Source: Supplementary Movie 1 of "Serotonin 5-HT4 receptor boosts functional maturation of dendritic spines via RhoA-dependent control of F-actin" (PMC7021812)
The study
The authors ask how the serotonin receptor 5-HT4R acts on small Rho GTPases, the actin cytoskeleton and cell shape, using N1E-115 neuroblastoma cells and hippocampal neurons.

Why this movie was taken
It follows RhoA activity live in a single N1E-115 cell co-transfected with 5-HT4R (mCherry-tagged according to the paper) and the FRET biosensor Raichu-RhoA. Single panel of confocal ratio images: colour shows the YPet/mTurquoise (acceptor/donor) ratio, and a higher ratio means higher RhoA activity. No colour key is printed; warm colours are probably high ratio and blue low, but this is not stated. A thin white line follows the cell edge; it is probably a computed cell contour. The cell is imaged for about 5 min under control conditions, then serotonin (5-HT, 10 µM according to the methods) is added and imaging continues for 15 min. The red spot at top right marks 5-HT being present. The methods give one image every 2.5 min, and a 7.5 min baseline instead of 5 min, so exact frame times are unsure. No clock or scale bar is visible in the frames supplied.

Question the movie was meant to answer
Does the RhoA sensor ratio or the shape of the cell differ before and after 5-HT is added, and if so, when and where?

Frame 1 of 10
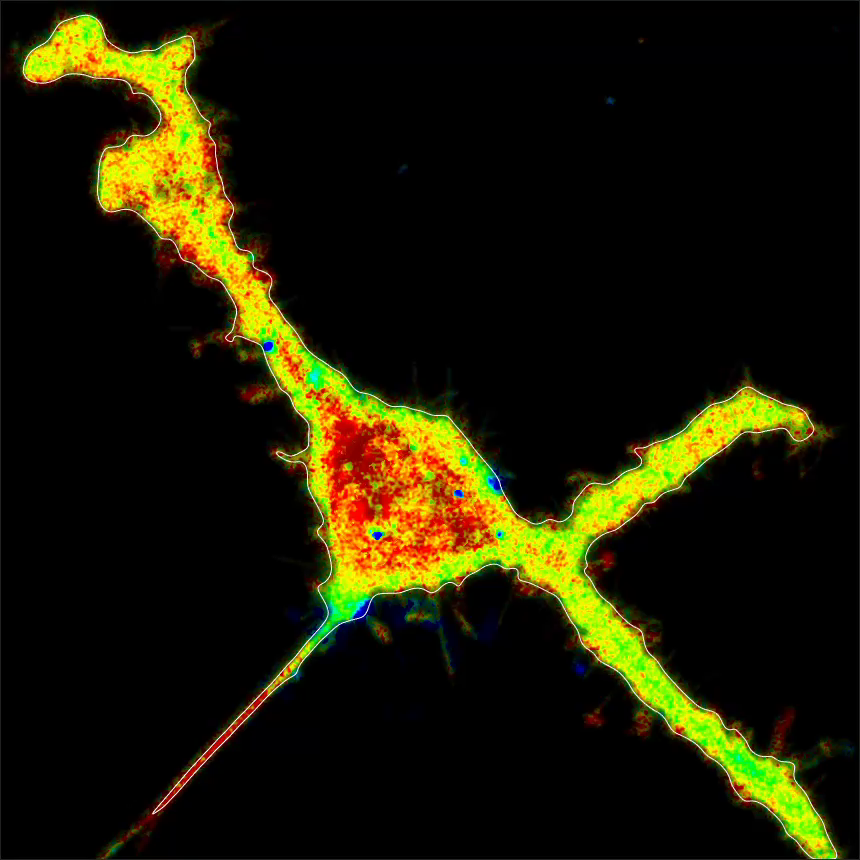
This N1E-115 neuroblastoma cell carries the serotonin receptor 5-HT4R and Raichu-RhoA, a sensor whose FRET rises when its RhoA module binds GTP, so its ratio reports the local balance between RhoA's activators (GEFs) and inactivators (GAPs). Active RhoA drives ROCK and myosin II contraction, and formins that build actin filaments. In earlier work 5-HT4R coupled to Gs, raising cAMP, and also to G13, which can activate RhoA through RhoGEFs and make neurites retract and cells round up. Adding serotonin will test whether that route raises RhoA activity here, where, and whether shape follows.

No serotonin marker is shown, so this is the baseline. The cell is well spread: its soma extends a broad, lobed process, a second that forks into two long branches, and one very thin process, while fine filopodia-like projections fringe the edges. Contractility is evidently not strong enough to collapse these extensions. If warm means high, RhoA activity is already appreciable, highest in the central soma and intermediate along the thick neurites. The soma is thick and contains the nucleus, so part of that gradient may not be signalling, and the high ratio in the dim thin process and fringe is less reliable.

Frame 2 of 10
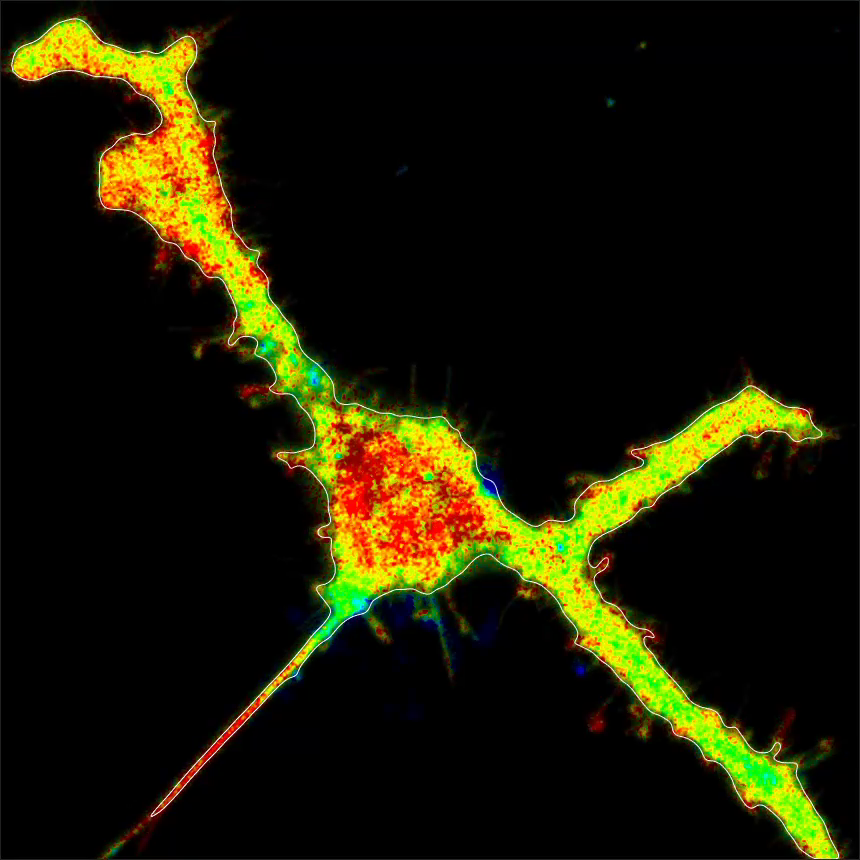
The unstimulated cell stays at rest with all its neurites out; serotonin is still absent, so any change here is baseline. The broad process lets its far tip creep outward, as actin protrusion slightly outdoing tension would do. The soma seems to draw in its flanks and narrow the neck of the broad process, but this is probably not contraction: the arched flanks dim while thin filopodia lying on the substrate brighten, and small low-ratio spots inside the soma fade, as expected if the image plane now lies closer to the substrate.

RhoA activity keeps its broad pattern, highest in the central soma if warm means high. The lower ratio at the neck of the broad process goes with that dimming and is not good evidence of local RhoA inactivation. The neurites barely change, apart from a faint patchy rise in the broad process's side lobe. A serotonin response must exceed these differences.

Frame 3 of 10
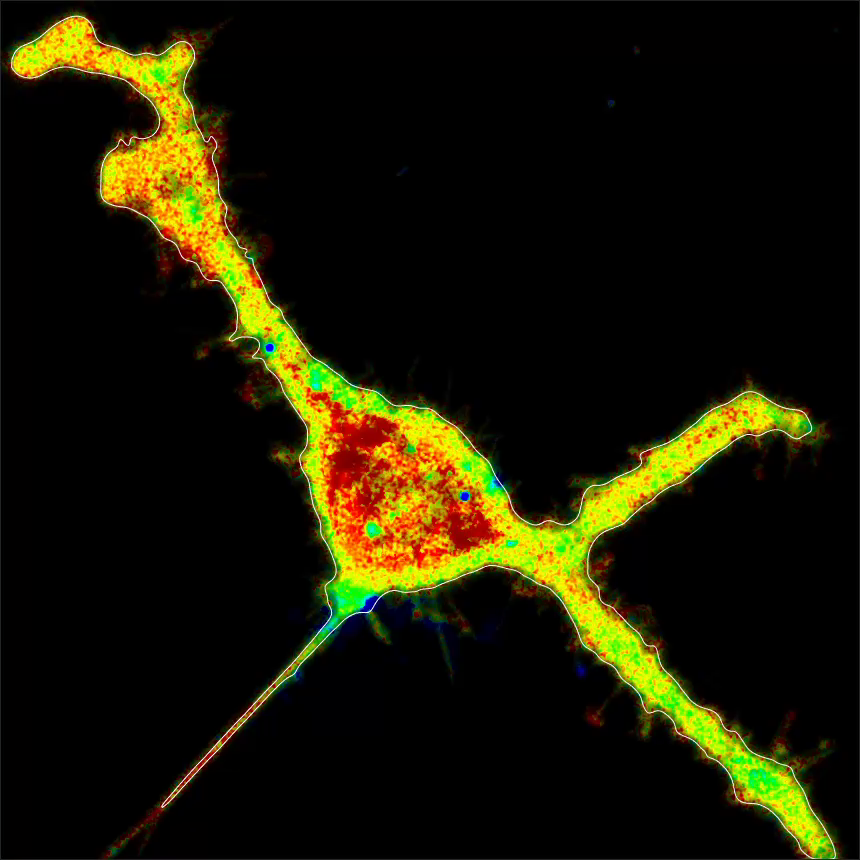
The cell is still unstimulated and keeps its shape: the soma's flanks and the neck of the broad process look as they did at the start. The small low-ratio spots also reappear close to where they first lay, and the substrate filopodia dim again. Structures that vanish and return in place point to the image plane moving back up, so the soma probably never contracted and refilled. The spots are probably fairly stationary organelles or inclusions with atypical fluorescence. Among the neurites, only the upper forked branch pulls its tip back slightly, a measure of ordinary baseline movement.

If warm means high, RhoA activity again looks strongest beside the broad process and near the base of the forked neurite, with a somewhat lower middle. Much of that change comes with the shift in plane, because thick and thin parts of the soma are sampled differently. The side lobe holds its ratio and the neck recovers. Along the neurites RhoA activity stays close to its starting level, which makes them the steadier place to look for a response.

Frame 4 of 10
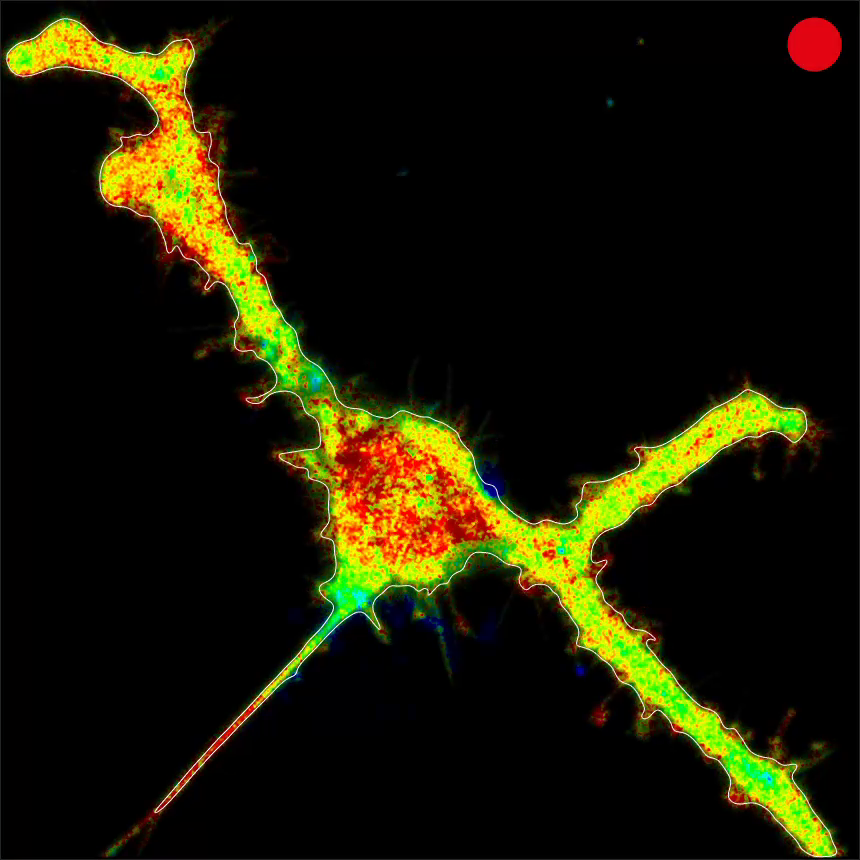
Serotonin is now present, but the cell shows no clear response yet: its neurites stay extended, the broad process even creeps out slightly at its tip, and RhoA activity does not rise. If this image follows soon after the addition, receptors may not yet have engaged enough G13 and RhoGEF to shift the sensor.

The soma appears to draw in, with concave margins, a narrow neck and pointed strands at its edge, which could be taken for RhoA-driven contraction. It is more likely the image plane dropping towards the substrate again. The soma closely matches the second image, before serotonin, with the same dim flanks, the same faded internal spots and brighter substrate filopodia. The pointed strands are mostly attachments already present at the edge, now included in the outline.

If warm means high, RhoA activity in the soma and at the neck looks lower than one image earlier, but the neurites match the second image almost exactly. So any RhoA activation is still absent, too small or too brief for this sampling.

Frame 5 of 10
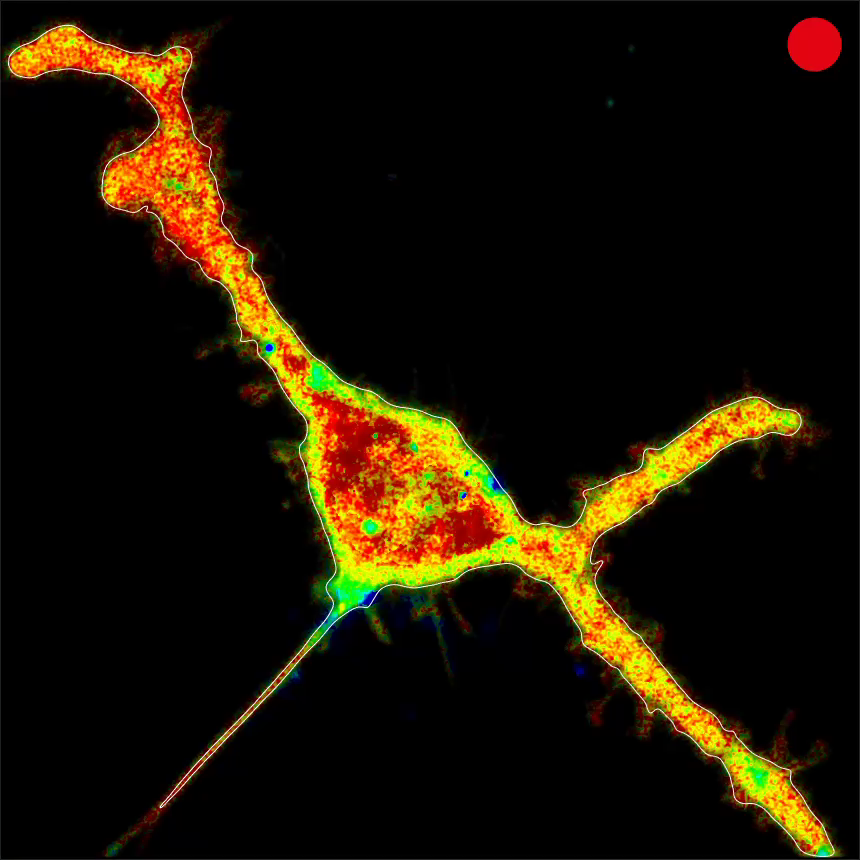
RhoA activity now rises along the neurites, if warm means high, the first clear change since serotonin arrived. The ratio climbs together along the broad process, its side lobe and both forked branches, where it had stayed nearly steady through every earlier image. Such a spread fits receptors throughout the neurite membrane engaging G13 and RhoGEFs. Focus is an unlikely cause, because the earlier shifts in image plane hardly changed these ratios.

The soma is different. Its flanks, neck and internal spots look again as in the first and third images, so its fuller, smoother outline marks the plane returning rather than cortical relaxation or tightening. Against those two images its average RhoA signal is almost unchanged, although the high patch near the base of the forked neurite is somewhat stronger. Neurites have more membrane for their volume, so a signal made at the membrane would probably show there first.

Every neurite stays extended, with slight tip retraction in the upper forked branch still within baseline movement. RhoA activation therefore precedes any clear change of shape.

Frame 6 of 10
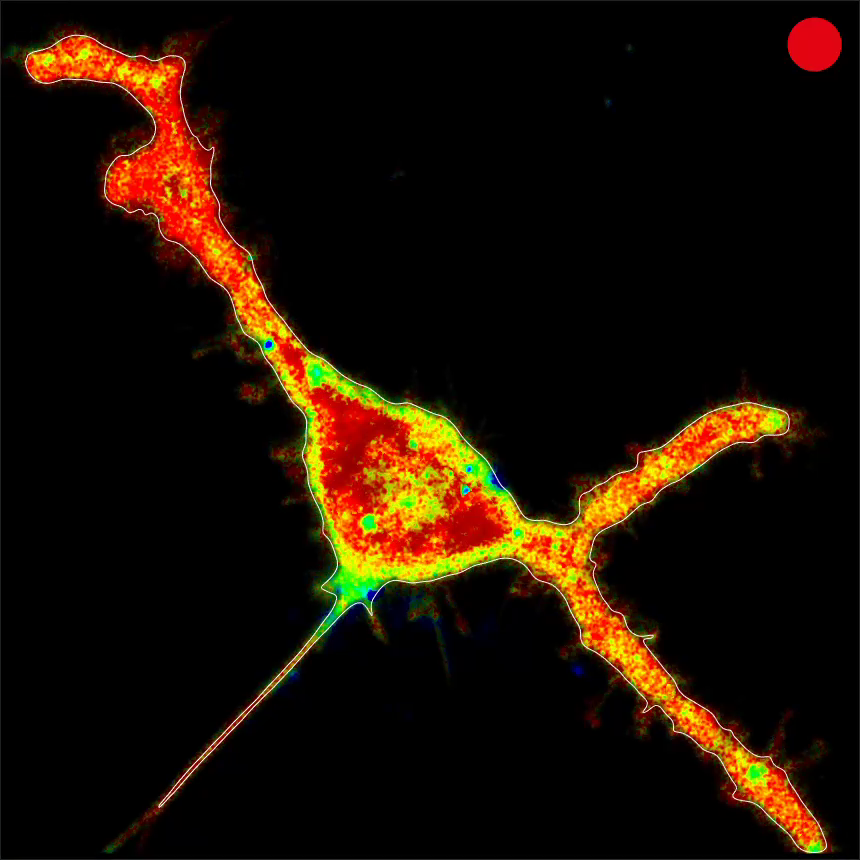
RhoA activation persists and strengthens in the neurites, if warm means high, so the rise in the last interval was not a single-frame fluctuation. The ratio climbs further along the broad process and its side lobe, and in both forked branches. In the soma, whose image plane is now steady, high-ratio patches spread and merge into a band around a slightly lower middle region. That region may overlie the nucleus, with active RhoA in the surrounding cytoplasm and membrane, though thickness could contribute. The base of the thin process still stays low.

The cell now begins to shorten from its ends. The broad process withdraws its tip, leaving a faint remnant where it stood, and both forked branches pull back slightly, while the soma barely changes size. This fits RhoA–ROCK–myosin tension outpulling weaker adhesions at the tips, although contraction itself is not imaged. The fine filopodia around the thin process's base stay in place, so no retraction is evident there. The shortening is small, so its continuation matters.

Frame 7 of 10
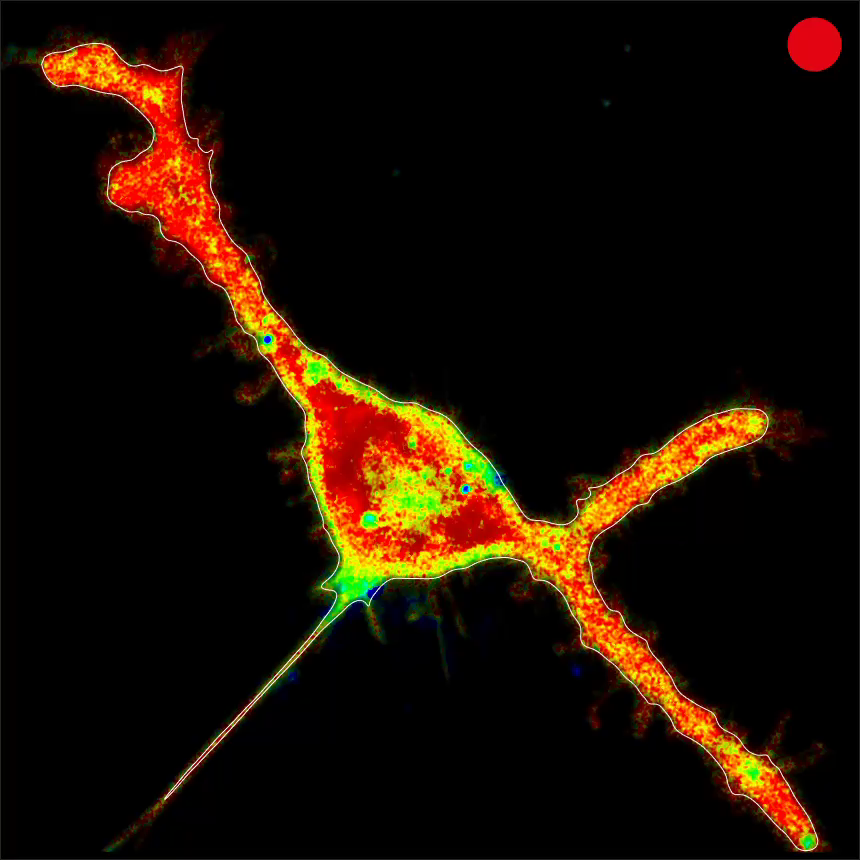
The cell keeps shortening from its neurite tips, so the retraction that began in the last interval is now sustained. The broad process and the upper forked branch withdraw most, the upper branch about twice as fast as before, and the lower branch slightly, while the soma barely changes size. Faint strands remain beyond the upper branch's tip, probably retraction fibres still attached to the substrate. Tips may yield first because their adhesions are few and tension pulls along the shaft, whereas the soma is held from several sides. The neurites remain long, so this is partial shortening, not collapse.

RhoA activity, if warm means high, levels off at its highest so far in the neurites: it creeps up in the forked branches and at the neck of the broad process, while the side lobe is about level. The soma's middle now falls clearly inside its persistent high-ratio band. Faster shortening as the ratio levels off fits already elevated RhoA maintaining ROCK–myosin tension, with shape lagging the signal. The tip movement now exceeds anything at baseline, but one cell without a vehicle control cannot prove serotonin is the cause.

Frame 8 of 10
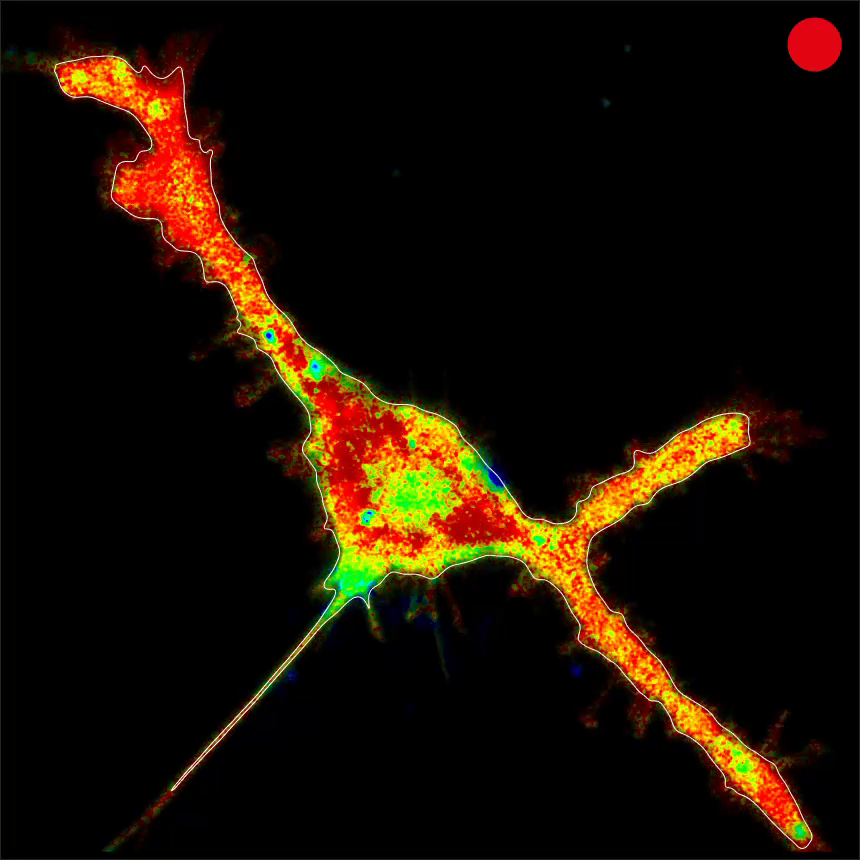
The neurites keep shortening for a third interval, so this retraction far outlasts the small tip movements of baseline. The upper forked branch withdraws to a blunt end, leaving a faint fringe of probable retraction fibres, and the broad process pulls back its tip. The lower branch also shortens, at a bit under half the upper branch's pace. The side lobe takes on a more angular margin, as expected if tension pulls membrane inward between surviving adhesions, though its area hardly changes. The soma shows no sign of rounding up; its slightly smaller outline goes with dimmer flanks and a lost internal spot, so the image plane has probably dipped again.

RhoA activity, if warm means high, remains elevated but starts to ease: it falls slightly along all three thick neurites, most in the upper branch, even as they shorten. Local shape change therefore does not follow the ratio moment by moment. GAPs or receptor desensitisation may be starting to limit RhoA, while established myosin tension and weakened adhesions sustain retraction. A drop this small could also be fluctuation or bleaching, and the patchier high-ratio band in the soma may partly reflect the shift in plane.

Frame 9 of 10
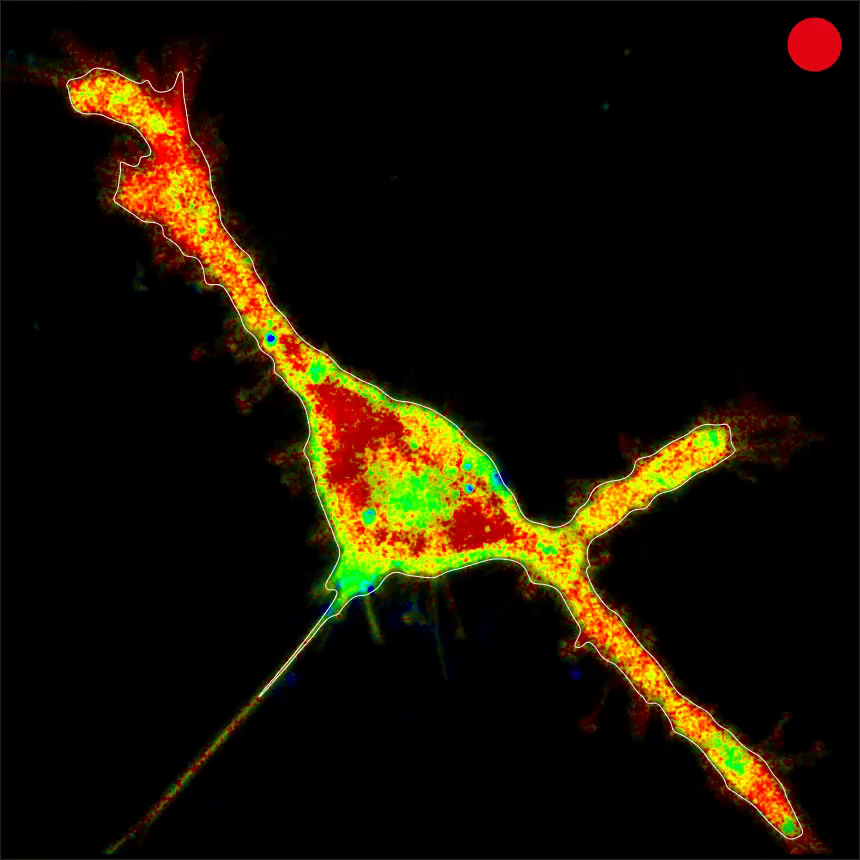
RhoA activity now eases clearly along all the thick neurites, if warm means high. The ratio falls most visibly in the broad process, from its shaft through the side lobe, and somewhat less in the forked branches, and it also continues to fall in the middle of the soma. GAPs overtaking GEF input as receptors desensitise could produce this. The soma's strongest patches persist beside the broad process and near the forked neurite's base, but that does not exclude bleaching: the image plane returns in this interval, which restores the patch near the fork, and the patches could sit near the top of the scale and hide a small fall.

Retraction nevertheless continues for a fourth interval: the broad process and upper branch again pull back their tips, leaving faint probable retraction fibres, and the lower branch shortens faster than before. Tension already built up probably carries this on. The thin process has not retracted; it still reaches as far, and only its outline is cut short where it is dim. The soma keeps its size, its straighter flank coming with the returning plane.

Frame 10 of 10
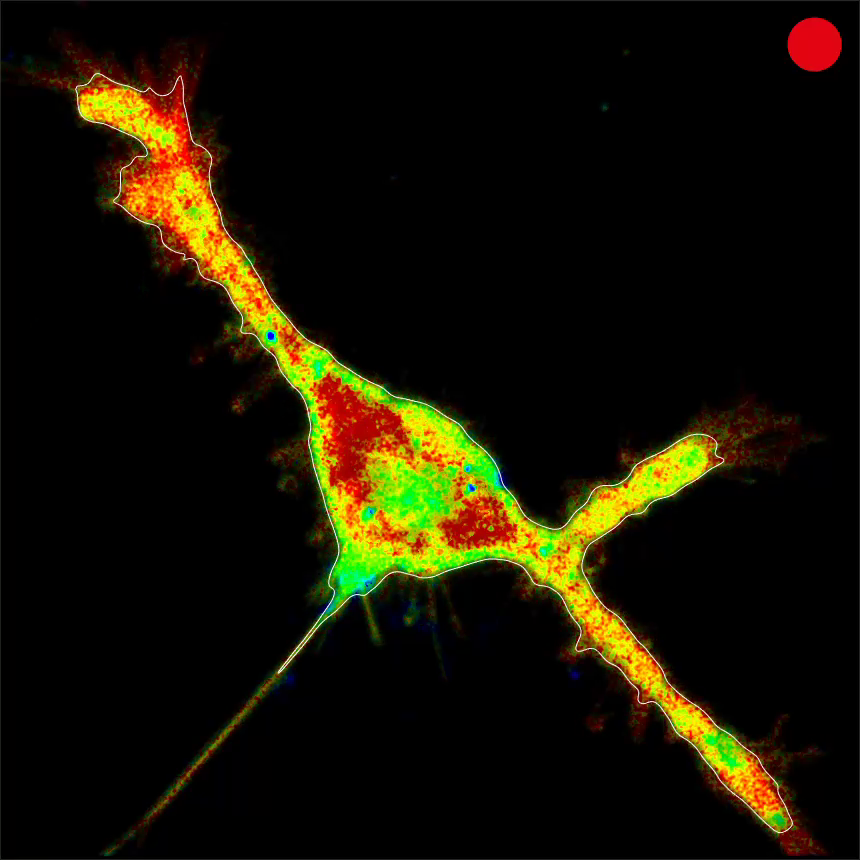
RhoA activity keeps easing throughout the cell, if warm means high. Both forked branches and their junction drop, the upper branch most, and the broad process declines further. The soma's two strongest patches remain but fray and weaken, and its overall ratio is now below its starting level. GAPs probably outpace GEF input in the neurites, but a fall this general, below baseline in the soma, could also include bleaching or changing thickness.

All three thick neurites still shorten; the lower branch keeps the faster pace of the last interval and leaves a faint remnant beyond its tip. The faint strands beyond the upper branch stay put as its tip recedes, which supports retraction fibres. The thin process keeps its reach, and the soma roughly its size.

Overall, after serotonin RhoA activity rises along the neurites, then declines, while clear retraction starts later and outlasts the peak; the upper branch has lost about a third of its length from the fork and the lower branch about a seventh. That order fits 5-HT4R–G13–RhoA signalling building ROCK–myosin tension, but this single cell shows partial shortening, not rounding, and cannot prove cause.

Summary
5-HT4R can couple to Gs and, in earlier work, to G13, whose RhoGEFs load RhoA with GTP; in hippocampal neurons its activation is reported to reduce neurite length and number through Gα13/RhoA [PMC12386363]. Active RhoA drives ROCK–myosin contraction, which pulls against actin protrusion and adhesion. Raichu-RhoA reports the GEF–GAP balance, assuming warm means high.

At 2.5 min per image, frames 1–3 cover about 0–5 min without serotonin. The cell holds its neurites out and their RhoA activity is steady. Serotonin is present from frame 4 (about 7.5 min), with no RhoA rise yet. RhoA activity rises along the neurites by frame 5 (about 10 min), is high through frames 6–8 and peaks around frame 7 (about 15 min). It then eases through frame 10 (about 22.5 min). The thick neurites shorten from frame 6 onward, leaving probable retraction fibres, while the soma roughly keeps its size. Rising tension probably overcomes tip adhesions, but neither myosin nor adhesions are imaged.

The soma seems to draw in at frames 2 and 4, before and just after serotonin, but this is probably a shift of the image plane towards the substrate: the two images match each other, and internal spots vanish and return close to the same places. Frame 8 shows a partial repeat.

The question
Yes, both differ, and the movie answers the question partly. RhoA activity is higher after serotonin along the broad process and both forked branches: compare frames 1–3 with 5–8. The soma's average rises little, although its high patches spread at frames 6–7. By frame 10 the upper branch has lost most of its rise, the broad process about half and the lower branch less than half. Shape changes later: from frame 6 to 10 the neurite tips withdraw steadily, well beyond baseline movement. By the end the upper branch has lost about a third of its length from the fork and the lower branch about a seventh. The lower branch's tip starts at the image border, so its early shortening is uncertain.

The timing fits a serotonin response but cannot prove one. There is one cell, no vehicle or receptor-blocked control, no colour key, and exact times are unsure. Supplementary Movie 2 appears to be a close view of this same cell's broad process, so it is not an independent repeat.

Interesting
First, RhoA activity eases in the neurites while their tips keep retracting. GAPs or receptor desensitisation may lower RhoA while established tension and weakened adhesions carry on. I am sure of the order, less of the cause: the soma's ratio ends below its starting level, so bleaching may contribute. Donor lifetime imaging, an unstimulated bleaching control and GAP knockdown would test it.

Second, the thin process keeps its reach while the thick neurites shorten; its shorter outline in frames 9 and 10 follows dim signal. It may carry little myosin, be mainly microtubule-supported, or be firmly anchored. I am fairly sure it persists, but its mechanism is a guess. Imaging myosin, microtubules and adhesions, then depolymerising microtubules, would separate these.

Third, the middle of the soma falls in ratio, most clearly from frame 7 onward, while its surroundings stay higher. It may reflect the nucleus, thickness or bleaching rather than signalling. I am sure of the fall, unsure of its meaning. A nuclear marker, z-stacks and a RhoA-insensitive sensor would test it.

